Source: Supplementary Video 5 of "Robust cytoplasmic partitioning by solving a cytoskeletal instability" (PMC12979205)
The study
The authors ask how the cytoplasm of early embryos is divided into compartments by microtubule asters, using undiluted frog (Xenopus laevis) egg extract, zebrafish and Drosophila embryos, theory and simulations.

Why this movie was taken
It shows extract treated with cycloheximide, which blocks translation of cyclin B1 and holds the cell cycle in interphase; untreated extract cycles repeatedly. The extract contains no cell membranes between compartments. Demembranated frog sperm is added so that nuclei form. A thin layer of extract under oil is imaged by spinning disk confocal microscopy. Two panels show the same field. Left: fluorescently labelled pig tubulin (green), reporting microtubules. Right: a lipid dye (magenta; octadecyl rhodamine B in the methods), reporting lipid organelles, and GFP-NLS (cyan), a protein imported into nuclei. The printed clock runs from -19.2 to 112.0 min; what time zero marks is not stated. Scale bar 500 µm.

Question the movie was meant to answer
How are microtubules, lipid organelles and nuclei arranged in extract held in interphase, and does that arrangement change over time?

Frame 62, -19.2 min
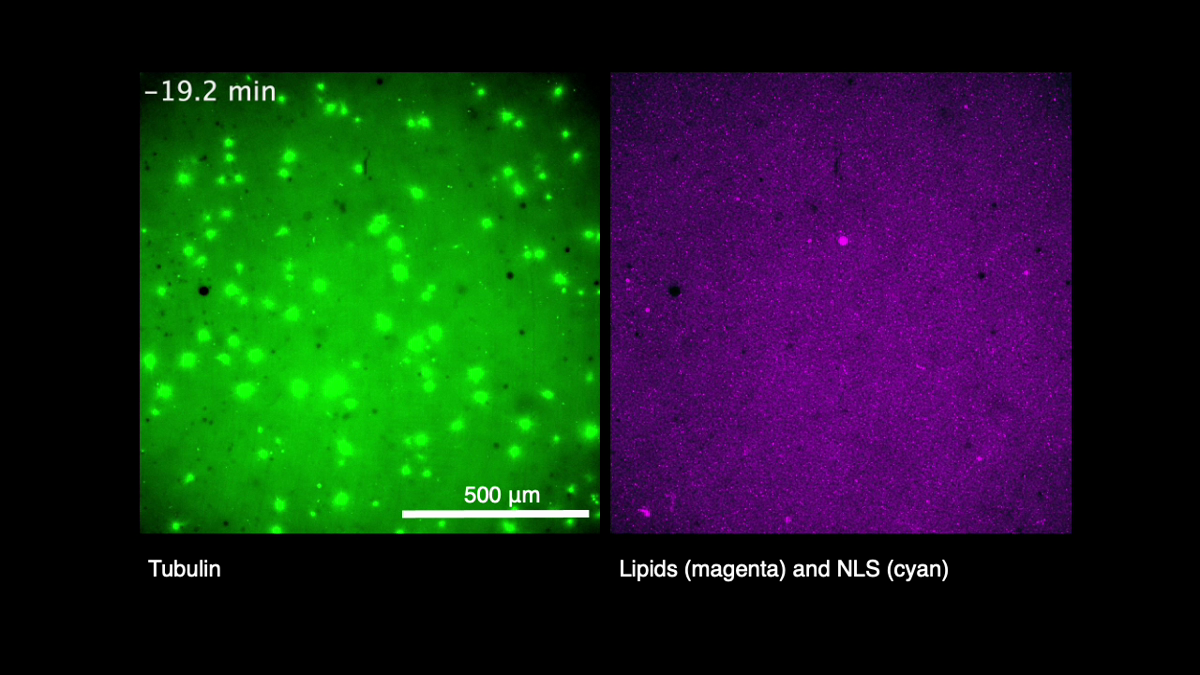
This is undiluted frog egg cytoplasm, spread under oil with no cell membranes to divide it. Added sperm supply DNA and centrioles, and the extract supplies tubulin, motors, membrane vesicles and import machinery. In interphase extract, centrosomes are known to nucleate asters that expand by microtubule growth and branching, while dynein carries organelles toward aster centres and membranes enclose the chromatin into importing nuclei. Where neighbouring asters meet, they can form boundaries that partition the cytoplasm. Cycloheximide prevents cyclin B1 synthesis, so Cdk1 should not rise again and no mitosis should reset the pattern; the test is whether interphase compartments then persist or change.

At this point the cytoplasm is not yet compartmentalized. Tubulin is concentrated in about a hundred compact, unevenly spaced foci, mostly 15–55 µm across, within a diffuse background that is probably mostly unpolymerized tubulin. These are probably small microtubule arrays around sperm centrosomes and chromatin, still too short to meet as broad asters. Lipid organelles remain finely dispersed, with no enrichment matching the foci, so organized transport has not visibly begun. No GFP-NLS-filled nuclei are evident, suggesting that import-competent envelopes have not formed. The extract may be just leaving its M-phase-like state or very early in interphase; this frame cannot distinguish them.

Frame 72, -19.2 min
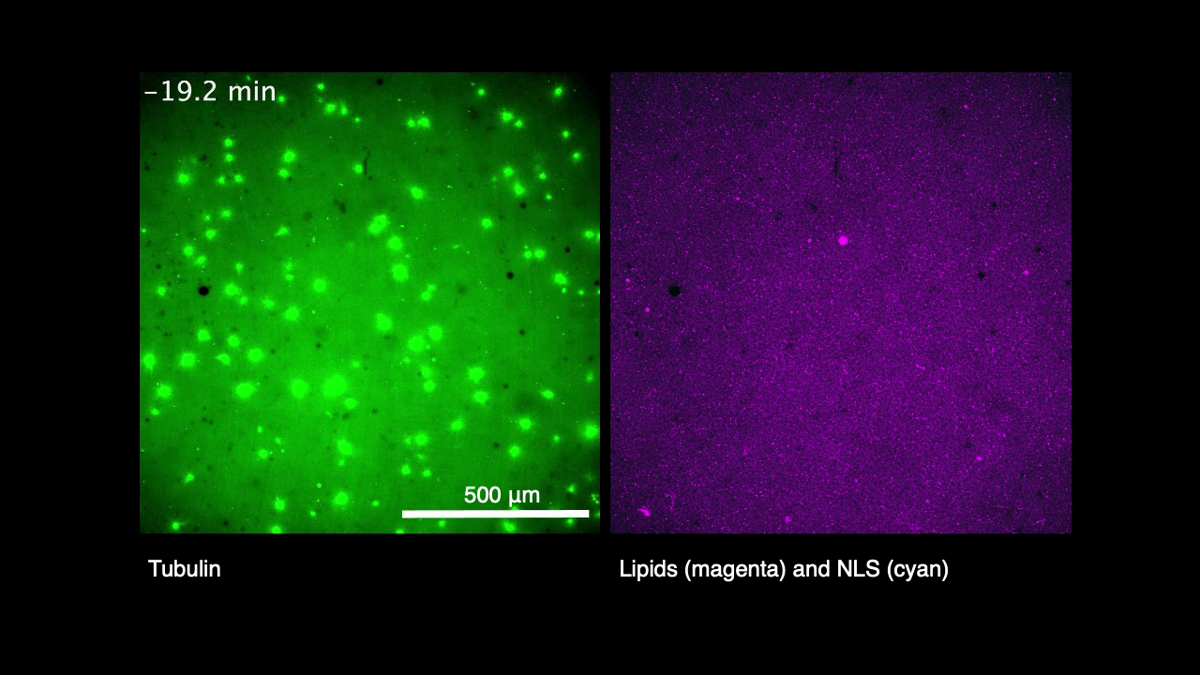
The extract has had no time to change: the clock still reads -19.2 min, and the tubulin foci, dispersed lipid organelles and absence of GFP-NLS-filled nuclei are the same as before. The movie is holding a single time point, so this stillness says nothing about whether the microtubule arrays are stable or the cell cycle is arrested. It remains the starting state, with compact arrays separated by cytoplasm that has no visible boundaries, against which any later aster growth, organelle transport or nuclear import can be judged.

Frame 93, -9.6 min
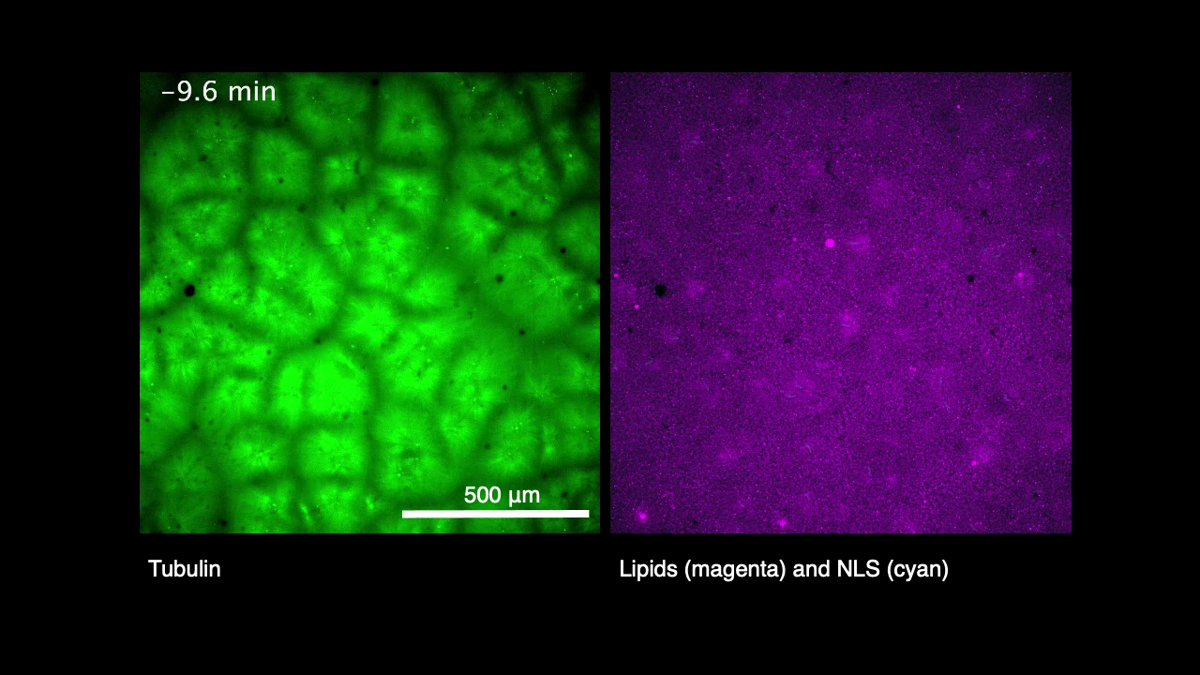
The cytoplasm has divided itself into compartments: the compact arrays opened into radial interphase asters that grew until they met. They expanded first, their edges advancing at very roughly 10 µm/min. By about -12.8 min they filled most of the space, and tubulin-poor seams then sharpened between them, outlining domains often 150–250 µm wide. The seams look darker than the original background, so microtubules there are probably sparse and soluble tubulin may have been drawn into the asters. In other extracts, antiparallel microtubules at such borders recruit PRC1 and Kif4A, which limit growth, but neither is labelled here. Some closely spaced foci now share one domain, so not every array secured its own border.

This rapid shift from short to long arrays supports exit from an M-phase-like state near the start. Lipid organelles respond later and weakly, forming faint hazes near several aster centres, consistent with dynein transport inward. Very faint GFP-NLS rods appear within asters for the first time at -9.6 min, after the asters have already met, so microtubule partitioning precedes visible nuclear import by about one time step.

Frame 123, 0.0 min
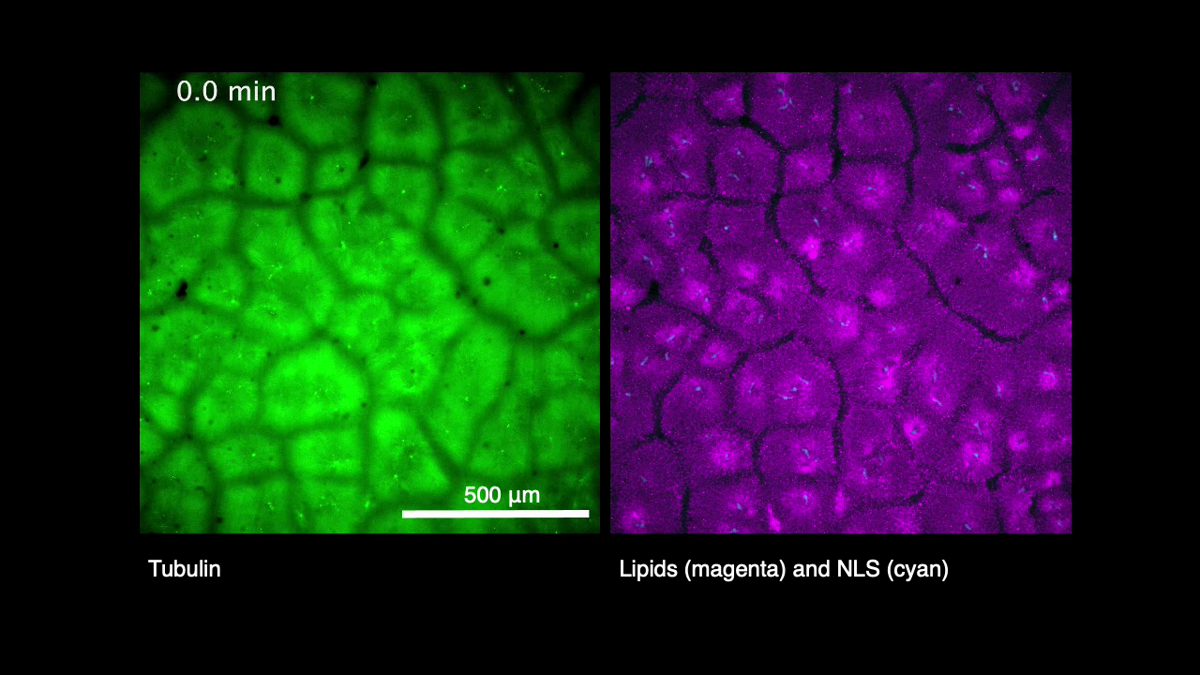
The asters are now organizing the rest of the cytoplasm: lipid organelles gather toward their centres while nuclei import more protein. By -6.4 min the faint lipid hazes have strengthened, and by 0.0 min most centres carry a lipid-rich halo, while narrow lipid-poor gaps open along many tubulin-poor borders. Inward dynein transport would explain both, although contraction of the microtubule network could also pull organelles off the borders. The faint GFP-NLS rods seen at -9.6 min become clear by -6.4 min, mostly within the halos, and keep brightening, so envelopes are now import-competent around still elongated sperm chromatin.

Tubulin becomes more even inside the domains as the bright radial centres fade, probably because microtubules now fill them more uniformly. The borders are not equally secure: a seam splitting one large domain fades away, and several central borders lack a lipid gap. Neighbouring asters there are probably interpenetrating or fusing, and several domains hold more than one nucleus.

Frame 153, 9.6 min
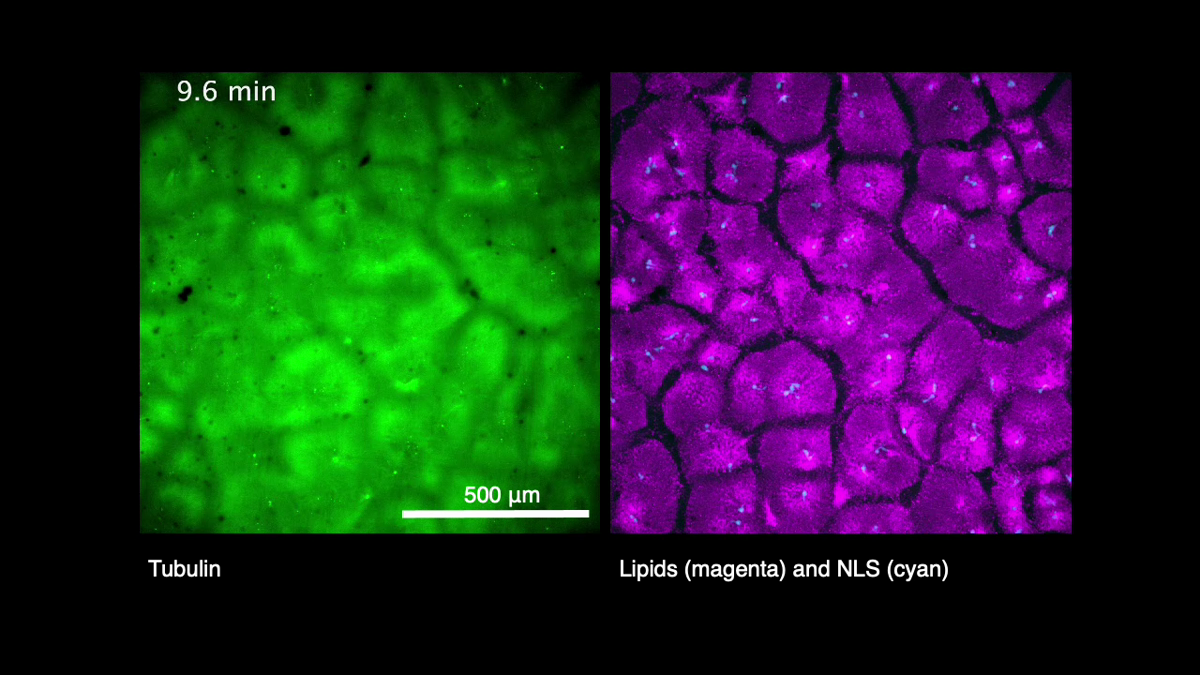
The extract keeps its organelles in compartments, but microtubule and lipid borders now part ways. Lipid-poor gaps at least double in width, to about 20–40 µm, as lipids withdraw toward aster centres, consistent with continuing dynein transport or network contraction. Meanwhile most tubulin-poor seams lose a quarter to a half of their contrast, and many are hard to trace by 9.6 min, although the long diagonal seam between the large upper-right domains stays strong. Tubulin specks remain just as sharp, so this is not simple loss of focus. Microtubules are probably growing across the weaker borders, though soluble tubulin may also even out. Such invasion need not be driven by dynein: in the same study's dynein-inhibited interphase extract, tubulin seams still break up while lipids form little or no halo. A lipid gap therefore no longer guarantees a sharp microtubule border.

Several lower-central borders that lacked lipid gaps have now opened them, so my earlier suggestion of fusion was premature there; their organelles simply cleared later. Other nuclei still share continuous lipid territory. One small round halo between larger domains becomes a narrow wedge, as if its aster is being squeezed by its neighbours. GFP-NLS rods become brighter and many more compact, so import continues, probably as sperm chromatin decondenses and nuclei swell.

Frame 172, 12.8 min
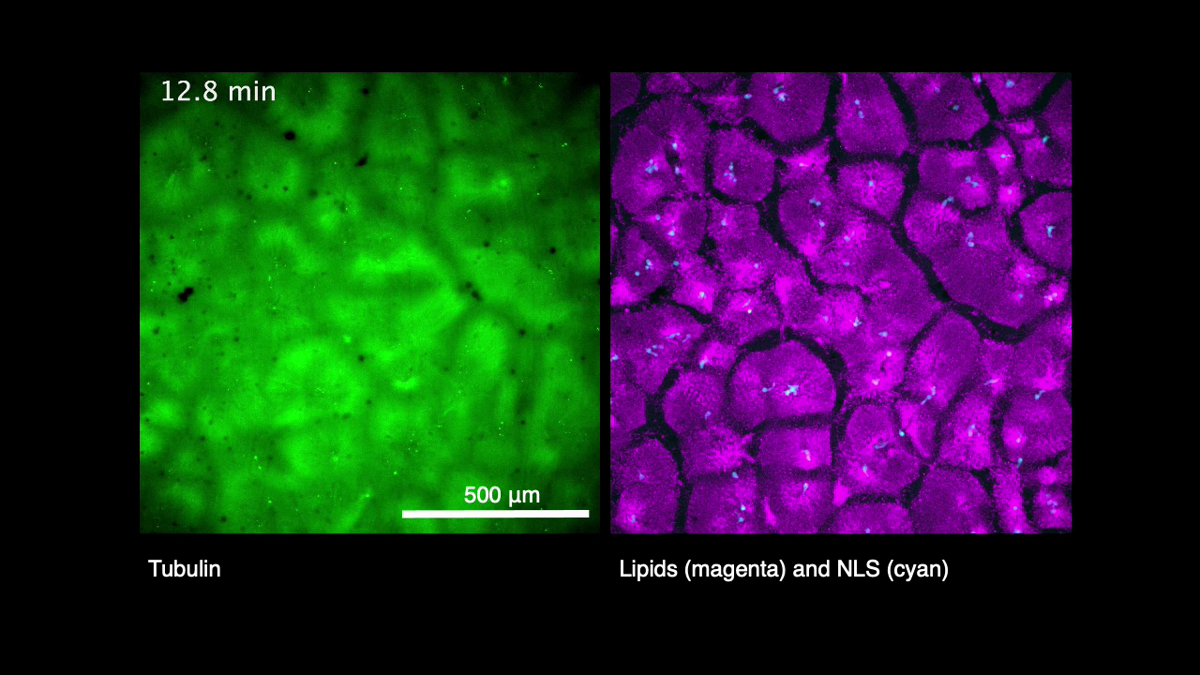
The extract still holds its compartments over this single time step, while its nuclei keep importing protein. GFP-NLS brightens in many nuclei, most clearly in the cluster inside the large rounded lower-central domain, so envelopes are intact and pores active. Several nuclei sit close together within one lipid territory there, with no new lipid gap separating them.

The lipid-poor gaps keep widening, several of them by roughly 5–12 µm to about 30–40 µm, so inward transport or network contraction has not yet reached a balance. Some lipid edges look more ragged, and a thin lipid strand now spans the gap above the rounded domain. Organelles there may be moving along microtubules that cross the border, an early hint that a lipid gap is not a fixed barrier, but one strand does not establish invasion. The squeezed wedge persists, so its aster has not yet been absorbed. Tubulin seams blur further at several borders.

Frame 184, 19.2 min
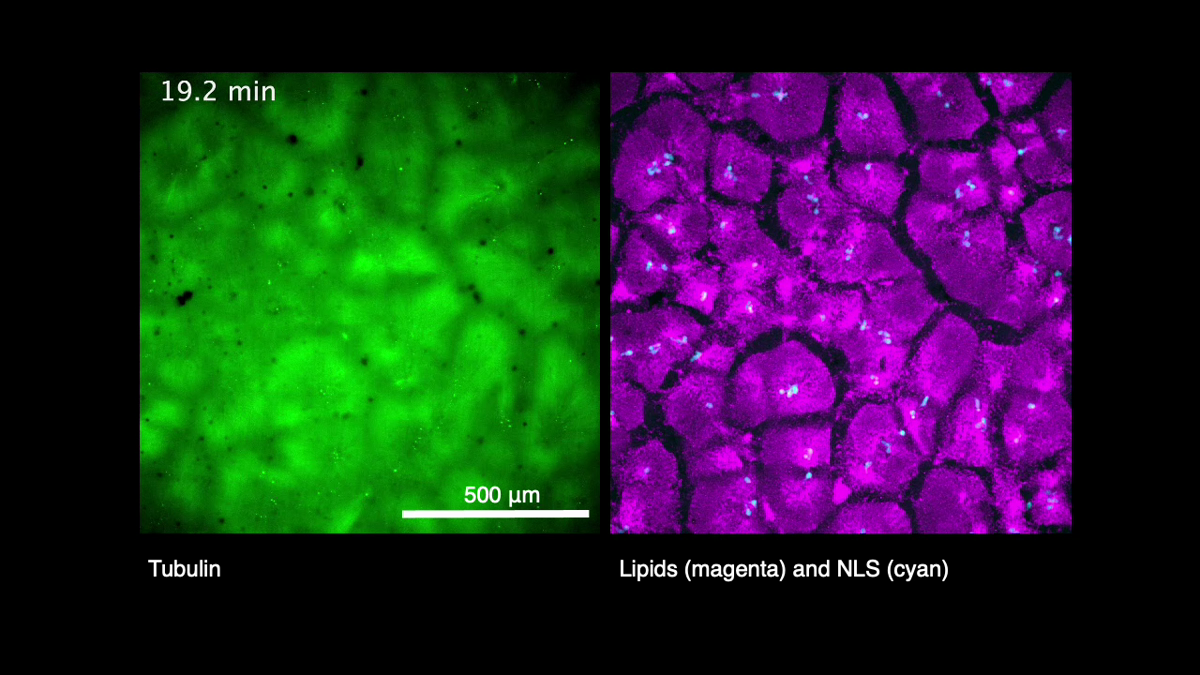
The compartments are starting to merge locally, even though the extract should still be in interphase. In the upper-left domain, the lipid-poor slit between two nuclear groups fills in and the groups draw close together, leaving one continuous lipid territory. Dynein pulling on microtubules from both asters could bring their nuclei and organelles together, much as it gathers organelles within a single aster. Near the centre, the lower part of a diagonal lipid gap also breaks up, as clumps and strands of lipid cross it between about 16.0 and 19.2 min. The strand above the rounded domain persists and broadens to roughly 25 µm, so organelles keep entering that gap too. The wider gaps elsewhere still hold, and some continue to widen.

GFP-NLS-filled nuclei become brighter and rounder, and those in the rounded domain pack closer together. Not all nuclei move inward: one in an upper domain shifts roughly 45 µm to its lipid edge, mostly in the first of the two time steps, perhaps drawn toward a neighbouring aster. Tubulin seams stay too blurred to show whether microtubules lead these crossings.

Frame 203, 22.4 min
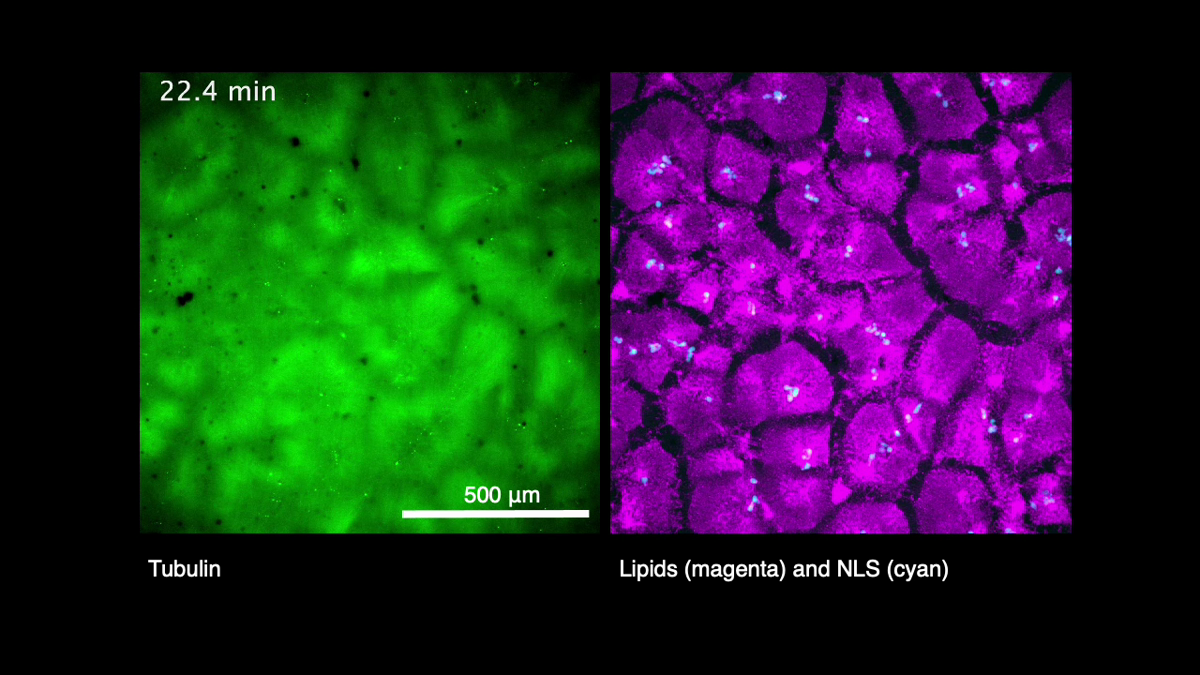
The asters now seem to be pulling nuclei across and between lipid territories, so the interphase compartments keep losing independence. The nucleus that had drifted to the edge of its upper domain moves about 35 µm further in one time step (roughly 11 µm/min) and now sits in the lipid-poor gap, heading toward the domain above. That strengthens the case for pulling by a neighbouring aster: the tubulin seam along this gap has already all but vanished, so microtubules probably span it, and dynein on the nuclear envelope could carry the nucleus along them. Bulk cytoplasmic flow is less likely, because nearby lipid edges move much less.

Elsewhere nuclei converge. Above and to the right of the rounded domain, two groups close up into one chain, and a stretched-out group in a more central upper territory gathers into a tight cluster. Lipids also bridge parts of the gaps near the lower-left edge, leaving separate dark pockets, and widen their crossing above the rounded domain, while the broad diagonal gap still holds and keeps a clear tubulin seam.

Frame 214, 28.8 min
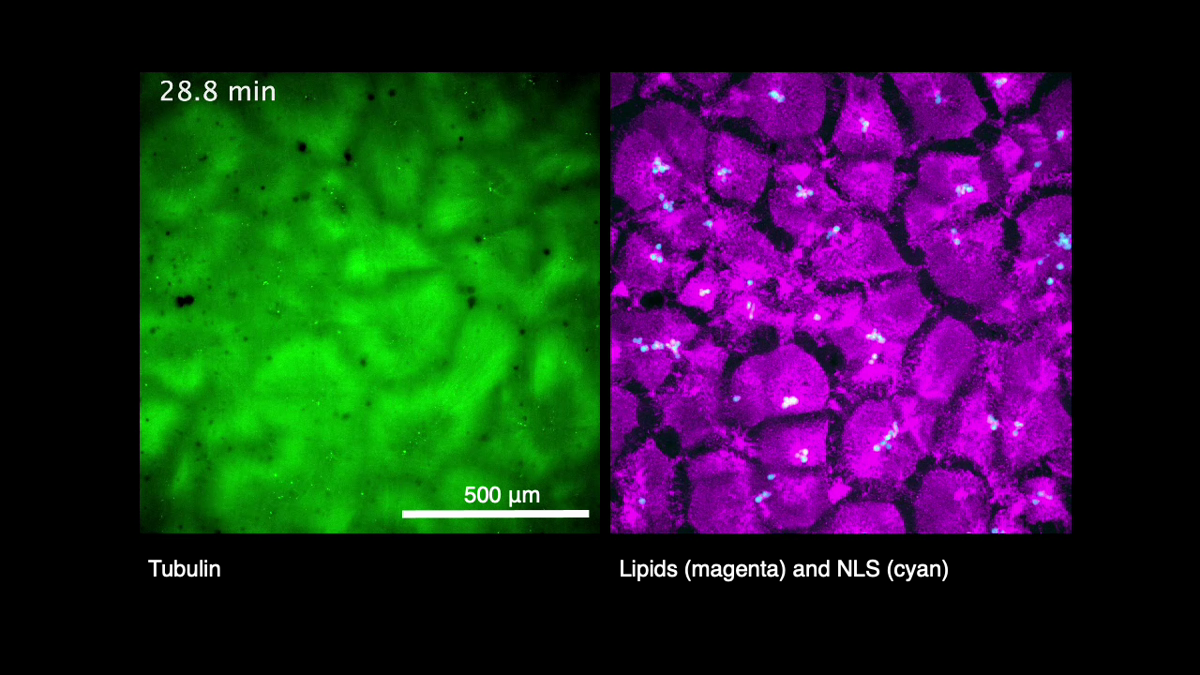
The asters are now transferring nuclei between lipid territories while much of the organelle pattern stays put. The nucleus in the upper gap completes its crossing, travelling about 65 µm (roughly 10 µm/min) to join the nucleus in the domain above. Another nucleus enters the left edge of the rounded domain from its neighbour at a similar speed. Below and to the right, the nuclei in the squeezed wedge move out and join their neighbour's nuclei in one chain, although the wedge's bright lipid remains. Its aster is probably losing its nuclei before its organelles are fully absorbed.

These directed moves, past lipid edges that barely shift, fit dynein pulling nuclei along microtubules that span borders. Both border crossings happen where the tubulin seam has already disappeared. Capture probably makes the moves abrupt: one nucleus in the central upper territory moves little until 25.6 min, then travels nearly 60 µm toward its upper-left edge. The broad diagonal gap still holds, and it retains its tubulin seam, but the strand above the rounded domain has grown into a lipid bridge about 40 µm wide. A lipid-poor border need not stop nuclei or, in places, organelles. Individual tracks remain unresolved.

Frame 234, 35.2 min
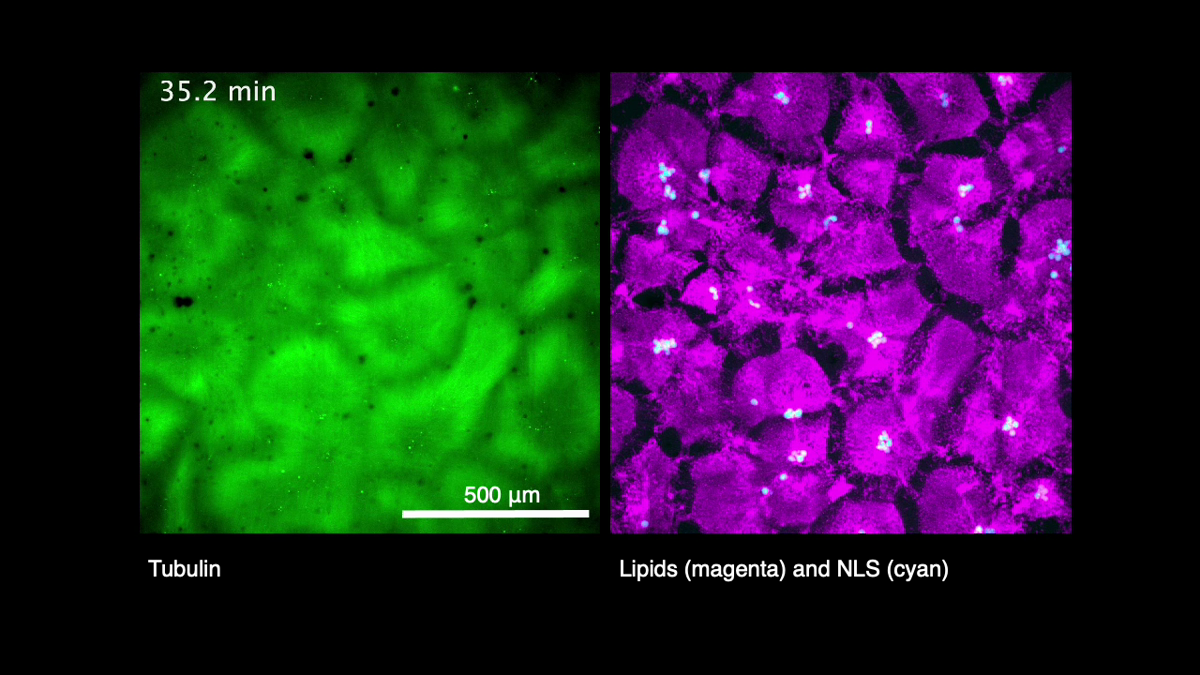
The asters are now drawing nuclei into fewer, tighter clusters, including across compartment borders. Several strung-out chains within domains have become compact rosettes, as expected if dynein pulls nuclei toward shared centrosomes. A lone nucleus in the crowded central territory travels about 90 µm (about 14 µm/min) toward the central cluster above and to the right of the rounded domain.

In the rounded domain, the main cluster moves as a unit about 35 µm into the lower lipid-poor border, toward the cluster below, and by 35.2 min a thin lipid strand links the two. The strand probably marks microtubules bridging the gap, where the tubulin seam had already faded away before the nuclei arrived. The domain's lipid body barely moves, so its nuclei are being displaced from its organelles. At upper left, nuclei from a smaller domain similarly shift about 50 µm to the border with a larger cluster, where the gap fills with lipid.

The wide gaps to the right still hold. Tubulin forms broad, faintly fibrous patches that do not match the lipid borders closely, consistent with microtubule continuity across some of them.

